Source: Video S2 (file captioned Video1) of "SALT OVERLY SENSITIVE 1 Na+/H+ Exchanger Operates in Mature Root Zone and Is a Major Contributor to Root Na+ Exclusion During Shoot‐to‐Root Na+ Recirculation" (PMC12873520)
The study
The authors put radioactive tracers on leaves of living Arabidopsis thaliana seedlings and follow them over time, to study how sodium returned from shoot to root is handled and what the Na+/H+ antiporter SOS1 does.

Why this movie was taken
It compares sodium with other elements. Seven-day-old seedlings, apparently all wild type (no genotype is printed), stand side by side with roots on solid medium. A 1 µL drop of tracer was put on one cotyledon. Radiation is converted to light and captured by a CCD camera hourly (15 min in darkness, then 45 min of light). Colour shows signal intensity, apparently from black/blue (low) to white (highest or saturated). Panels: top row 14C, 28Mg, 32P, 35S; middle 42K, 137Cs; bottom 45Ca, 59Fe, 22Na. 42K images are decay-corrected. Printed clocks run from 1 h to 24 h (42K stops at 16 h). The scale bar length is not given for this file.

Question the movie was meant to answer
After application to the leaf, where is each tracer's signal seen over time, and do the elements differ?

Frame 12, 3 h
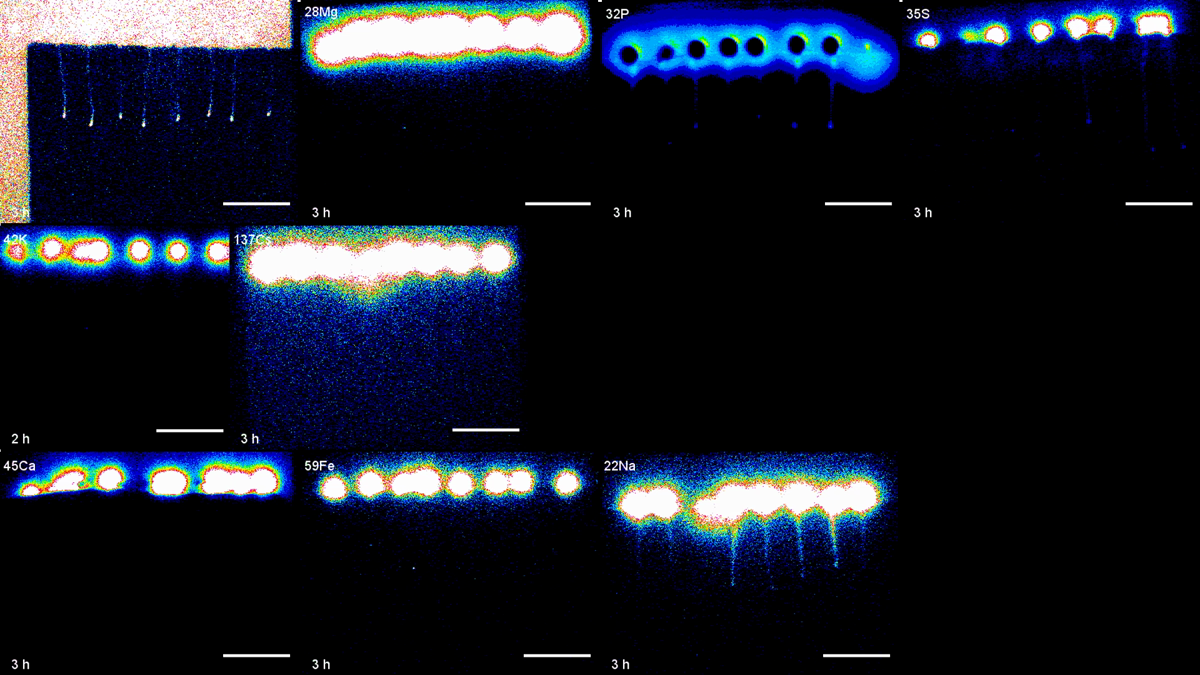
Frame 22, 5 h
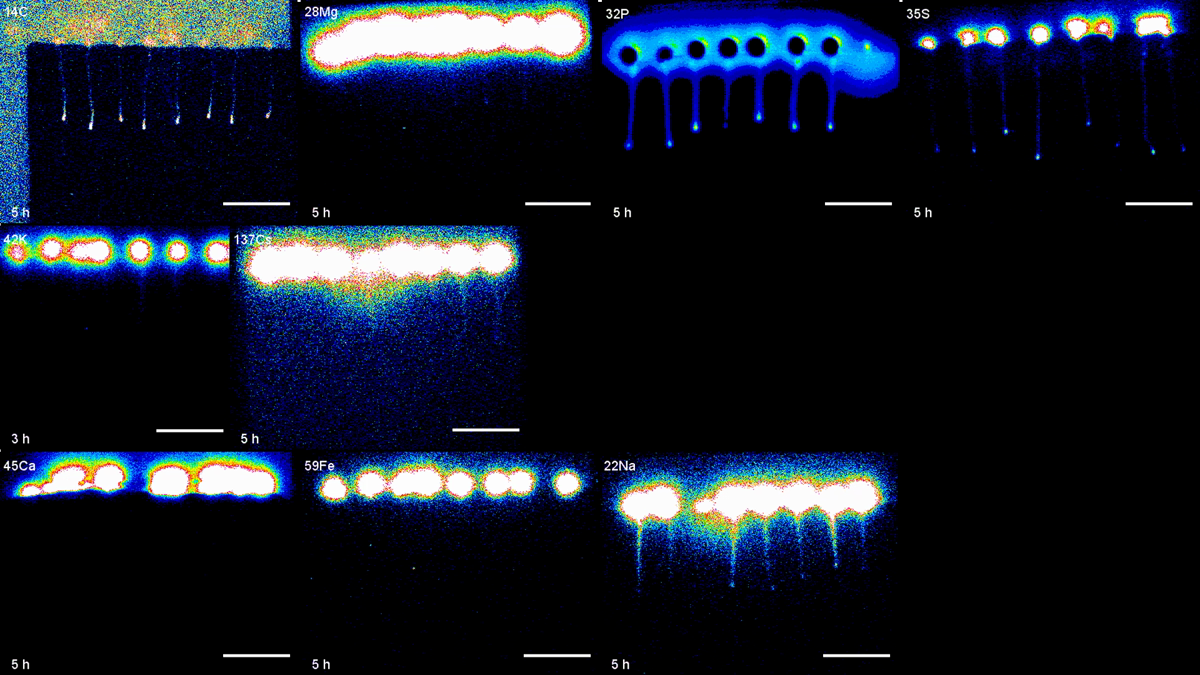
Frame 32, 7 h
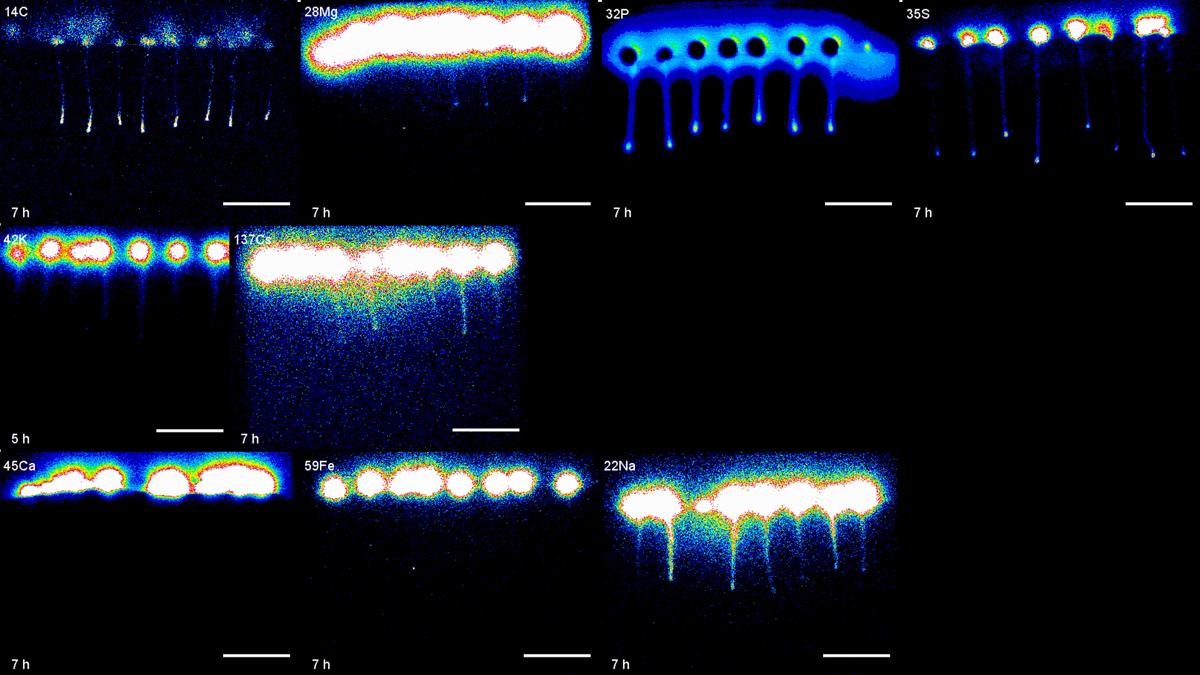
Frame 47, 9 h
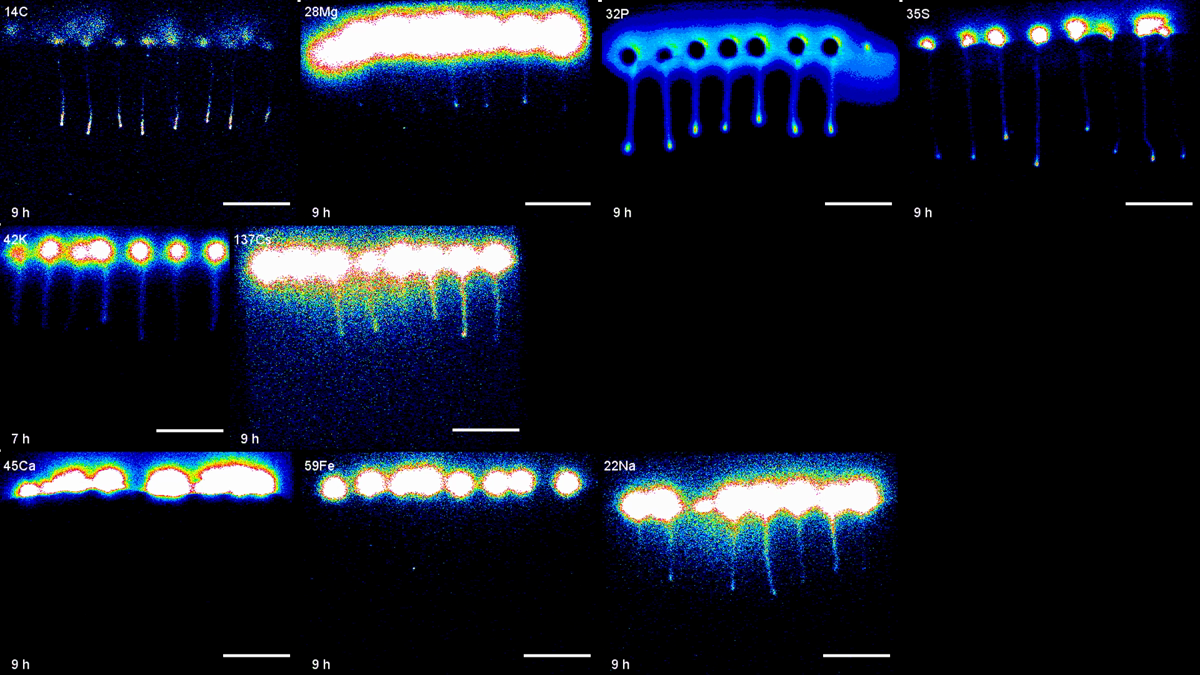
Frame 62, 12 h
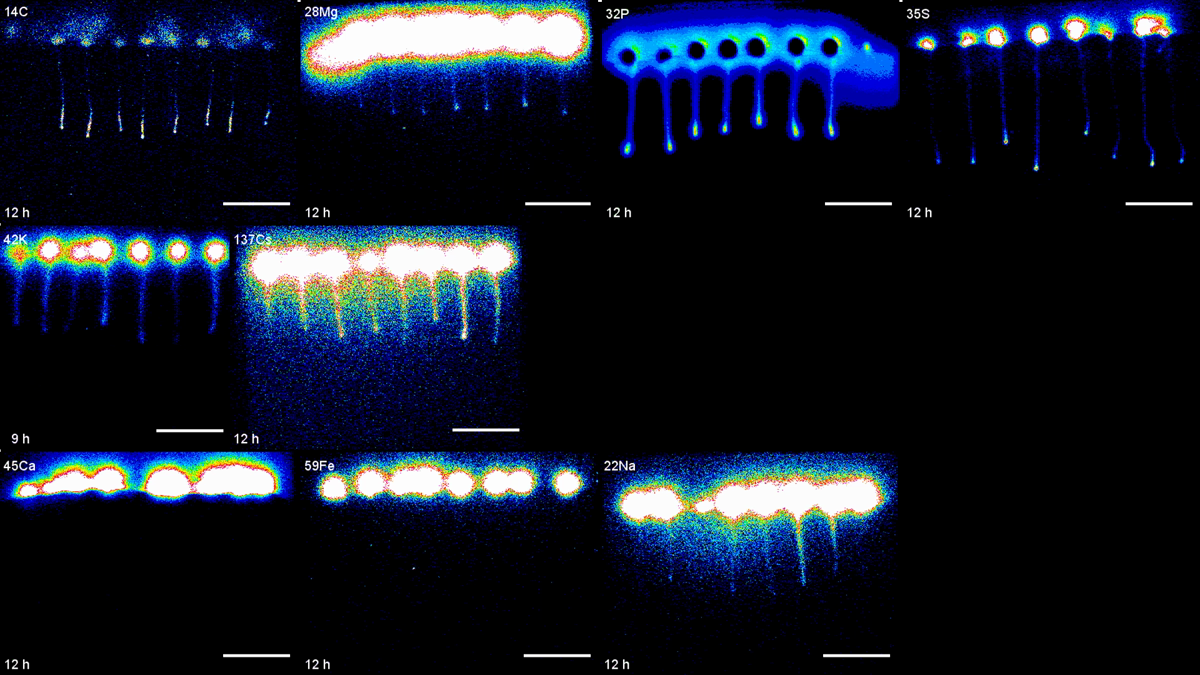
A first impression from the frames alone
Sodium passes through wild-type roots as discrete, plant-by-plant pulses, one of them switching on within an hour. Seen: individual 22Na roots brighten and then dim at different clocks (about 5, 7, 9 and 12-13 h), and one root that is faint at 11 h is bright along its length at 12-13 h and mostly faded by 15 h. 137Cs and 42K in equivalent plants rise and then hold. Established: 22Na decays over years, so the dimming is not decay. Inference: phloem entry of Na+ seems episodic, perhaps through a sudden breach in cuticle entry or a change in loading, and is followed by clearance within a few hours. A steady leak from the leaf would not predict this. A late droplet movement or wicking down the hypocotyl is the main mundane alternative.

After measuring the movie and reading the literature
Leaf-applied sodium crosses single roots in staggered bursts
After a drop of radioactive sodium is put on a leaf, five of seven Arabidopsis roots in this movie were bright for only one to three hours, not all at the same time, which fits a short burst of entry from the leaf followed by quick export from the root, although what times each burst was not tested.

Sodium from a leaf travels down the phloem and is then pumped out of the root by SOS1. The source paper shows wild-type roots fading and sos1 roots holding their signal. The question here is whether single roots light up and fade at their own times.

Three limits come first. No sos1 plants stand in the panel with staggered pulses. Leaves are saturated, so drop drying and entry were not seen. The supplementary figure on individual plants could not be opened.

The observation holds, more narrowly than stated. Five of seven roots stay above half maximum for three hours or less; one ramps and one stays bright for about nine. Two of seven switch on abruptly. One is nearly silent from 5 to 11 h, rises fourfold in an hour and fades by 16 h. Another rises elevenfold in two hours while its neighbour falls fourfold. Such opposite motion excludes a shared camera change, and other brightness measures agree except for the plateau root. Still, five of seven peaks fall at 5-7 h, and the excess spread depends largely on the latest root.

What ends a pulse? A root that cannot export sodium records its supply. In four of four sos1 roots supply peaks at 3 h, and 81-93% of the final level has arrived by 8 h. Feeding these records into an exporting root gives half-times of 0.25-0.5 h in all 15 pairings with three wild-type roots (r=0.72-0.98), while no export fits none. Saturated sos1 pixels make late supply uncertain. In the main movie, five roots halve in 0.75-0.94 h, or 0.96-1.44 h without subtracting the late level. Supply in a burst plus fast export is thus well supported; SOS1 as the exporter in the main panel is carried over.

What starts a pulse is open. Caesium, which stays in the root, also begins at staggered times in eight of eight roots, so private timing is not special to sodium. The second sodium movie is synchronous, with three of three wild-type peaks at 2-3 h. A timer that differs between experiments suggests entry from the drop, but published work on drying is mixed. One drop plainly spilled, and in three of seven plants, both abrupt ones included, the leaf halo fell at the switch hour; joint tests give p=0.05 and p=0.21. A sliding drop may explain some pulses.

The nearest known work is the source itself. What remains new is the brief, partly staggered course in single roots and a rough half-time. Unsaturated drops kept off the hypocotyl, with a phloem marker in both genotypes, would decide the timer.

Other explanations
1) Drop sliding or wicking along hypocotyl or root, then diffusion into gel: about 20-25% for at least some pulses. For: the drop near x=703 spilled at 1-2 h (saturated area 635 to 368 px by 3 h) and spread into the gel; leaf halo fell at the switch hour in 3 of 7 plants (R2 largest fall of 23 steps, R5 second, R3 third), including both abrupt roots. Joint test: p=0.05 for 3 of 7, but mean rank p=0.21, so suggestive only. Against: 4 of 7 show no such fall (R7's halo rose most at that hour); the known spill made a diffuse cloud, not a thin line to the tip.
2) Episodic phloem loading or flow: about 10%. Bursts would look the same; no phloem marker was co-applied. 32P and 35S in other plants show no late staggered bursts, though one P root is slow.
3) Sudden cuticle breach or drop drying: not separable here; both are forms of drop entry.
4) Colour scale, saturation, splicing or decay: under 3% (22Na half-life 2.6 years is established).
5) Loss of contact with the scintillator: under 3%; the line does not widen as it fades.

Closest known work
PMC12873520 (opened; source, nearest): same loss of 22Na from WT roots, retention in sos1, and export by SOS1. Left as new: brief, staggered single-root courses in one panel, staggered 137Cs onset, and an approximate half-time of an hour or less.
PMC6306450 (opened in passages): model of ion entry through cuticle with drop evaporation; cites glyphosate entering only after about 20 h at 100% humidity, when the drop had mostly evaporated. Same kind of timer; no sodium, roots or imaging.
PMC10304258 (opened in passages): Mg salt drying and leaf uptake; no clear trend, which counts against a simple drying story.
PMC6267115 (opened in passages): same imaging system; passages returned say nothing on pulses.
PMC13154432 (abstract only): 11C PET of Arabidopsis phloem; no sodium.
Eight searches found no paper on plant-by-plant sodium pulses; coverage is openly licensed titles and abstracts only.

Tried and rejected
All roots as pulses: dropped, R3 ramps and R6 is a plateau.
Strong asynchrony in every root: dropped, 5 of 7 peaks fall at 5-7 h.
Claim that averaging slows apparent clearance several-fold: narrowed; time above half maximum is 5 h for the mean against a median of 3 h for single roots.
Leaf fall at each pulse: 3 of 7 only, joint tests p=0.05 and p=0.21.
Gel gain beside emptied roots: R5 0.06-0.3 against about 0 for R6/R7 flanks; R2 lies in the spill cloud. Right direction, too weak to use.
Moving front in R2 at 6 h (0.50, 0.35, 0.14, 0.05 by quarter): hourly images give no speed.
The first fit used one WT root and three sos1 roots; replaced by all pairs.

